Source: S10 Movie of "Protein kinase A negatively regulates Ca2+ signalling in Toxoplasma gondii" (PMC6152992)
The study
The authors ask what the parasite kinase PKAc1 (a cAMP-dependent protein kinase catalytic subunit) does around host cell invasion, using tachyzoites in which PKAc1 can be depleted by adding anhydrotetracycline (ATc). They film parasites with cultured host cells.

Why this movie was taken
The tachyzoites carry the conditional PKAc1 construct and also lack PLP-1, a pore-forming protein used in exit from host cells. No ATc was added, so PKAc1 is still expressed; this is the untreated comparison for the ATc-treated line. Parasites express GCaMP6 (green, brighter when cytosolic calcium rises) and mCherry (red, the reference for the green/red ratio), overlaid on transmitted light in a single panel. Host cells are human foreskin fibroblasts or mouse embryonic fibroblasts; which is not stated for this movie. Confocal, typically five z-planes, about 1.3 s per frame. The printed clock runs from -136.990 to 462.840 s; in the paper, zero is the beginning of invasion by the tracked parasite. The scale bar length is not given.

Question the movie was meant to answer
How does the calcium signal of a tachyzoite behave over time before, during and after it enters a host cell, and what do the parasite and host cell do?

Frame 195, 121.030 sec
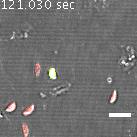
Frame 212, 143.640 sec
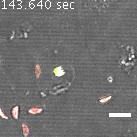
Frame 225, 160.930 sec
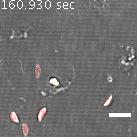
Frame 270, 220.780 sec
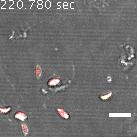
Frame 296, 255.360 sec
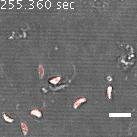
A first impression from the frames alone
Delayed two-phase displacement of the low-calcium intracellular parasite. Seen: after entry the parasite holds its place for over a minute. From about 80-90 s it slides along its own axis by roughly half a body length until about 150 s, then pauses. From about 221 s it creeps mainly sideways toward the central parasite. mCherry dominates throughout. The first phase opposes the creep of the strand and nearby dot. Inference: sideways creep fits host carriage of the vacuole; the lengthwise phase could be host transport, late inward movement of the vacuole or residual parasite motility. The pause and change of axis suggest two processes.

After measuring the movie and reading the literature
Parasite moves again after entering its host cell
About a minute after entering a cell, one Toxoplasma parasite slid forward half its length, paused, then drifted sideways for over two minutes, while nearby features of the cell moved differently; the cause was not tested.

The cause could not be tested: no membrane, nucleus or microtubule is labelled and no inhibitor was used. What can be said is that one Toxoplasma tachyzoite, after entering a cell and lowering its calcium, moves again in two ways.

It backs up about 2.4 px by 53 s and rests. From 79 to 145 s it slides 7.9 px, half its body, along its own axis and in the direction of entry. It pauses for about a minute. From about 209 s, mainly after 240 s, it moves about 9-10 px broadside to the right, with a smaller upward return. The first reader's description is right except that the early hold contains a recoil.

Drift does not account for this. Strand and dot rise 2-3 px during the downward slide and barely move sideways in phase 2; debris on either side moves left or stays put. Another internal-looking parasite shows neither phase. Flow in an unseen layer at the parasite's own depth remains possible.

The evidence on cause is mixed. Broadside movement is unlike gliding, so an outside force on the vacuole is likely in phase 2. It may be host carriage, but an extracellular parasite settles just before onset at the place toward which the tracked parasite then moves, so a pull through the surface is a serious rival. The green/red ratio is lowest in phase 1, which counts against gliding there; it climbs slowly in phase 2, as in the paper's own traces. Phase 1 begins about 47 s after the authors' completion of invasion (31.92 s). Host repositioning, or late settling of the vacuole along its entry path, both fit.

The sequence was not found in any of four other movies that could be tracked. Two show clear late displacement against landmarks, S7 and S11, in different patterns; S8 may be a depth change; S1 shows no slide by 202 s; S3 could not be followed. Late movement therefore occurs but is not general in this set, and two separate processes are reasonable but unproven.

The passages read, Fig 6, S9 Fig and S1 Text contain calcium ratios and invasion times, not movement after entry. The nearest paper opened, PMC5101828, describes new vacuoles of motor-deficient parasites trafficking in host cytoplasm. What remains new is the timing and order in a single parasite with its motor intact, of modest interest.

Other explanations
1. Late settling or freeing of the vacuole from its entry site, phase 1 (about 25%). For: same axis and direction as entry, recoil before it, leading end slightly first. Against: begins about 47 s after scored completion, lasts 66 s as a smooth ramp, no snap; neck not visible.
2. Residual parasite gliding, phase 1 (about 15%). For: lengthwise. Against: 0.12 px/s, green/red at its lowest (0.38-0.41). The later ratio rise coincides with phase 2, so parasite activity there is not wholly excluded, but movement is broadside (about 10%).
3. Extracellular neighbour pulling or pushing. Phase 1 about 5-10%: neighbour stays at y 77-78 from 61 to about 125 s and then moves up, opposite to the parasite. Phase 2 about 25% as main cause: neighbour settles at about (y 82, x 54-56) by 173-189 s, 20-35 s before fitted onset, holds x, and the tracked parasite approaches it and ends beside it. Timing is one coincidence.
4. Drift, unseen layer flow or codec artefact (under 10%). Against: landmarks disagree with one another and the parasite; three channels agree. Flow at the parasite's own depth is not excluded.
5. Parasite still outside (about 5%). Against: a check, optical change after entry.

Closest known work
PMC5101828 (opened, checks, passages): MyoA-deficient tachyzoites pushed by host membrane ruffles into a primary vacuole that traffics in the cytoplasm; also backward push of a few micrometres. Same: host forces move a new vacuole. Left as new: timing and order of movements in one parasite whose motor was not removed. It cites Suss-Toby 1996 for vacuole pinching off by a fission pore. PMC6893294 (opened): nuclear passage through the junction during entry, not later movement in the passage read. PMC7340009 (opened): no match for twist, fission, perinuclear, microtubule or migrat. Not opened, abstracts only: PMC4316648, PMC3681593. From memory, untested: twisting motion closing the vacuole (2018), and slow vacuole association with host centrosome or nucleus.

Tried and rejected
Red-minus-blue masks for shape: clipped at codec blocks. Stretch-then-snap of the trailing end: not held up by R-channel half-height edges, length about 12.4-14.5 px. Fixed-reference landmark matching failed late; chained matching used, discarding strand-right after frame 390 and lower_scar after 210. S7 frame-331 jump: merge with granules. First S11 landmark unreliable; replaced in a check. Arc at x 68-75 as host nucleus: unproven. First green/red script failed, rerun; it corrected my earlier statement that green simply stays low. S3 invader could not be followed.

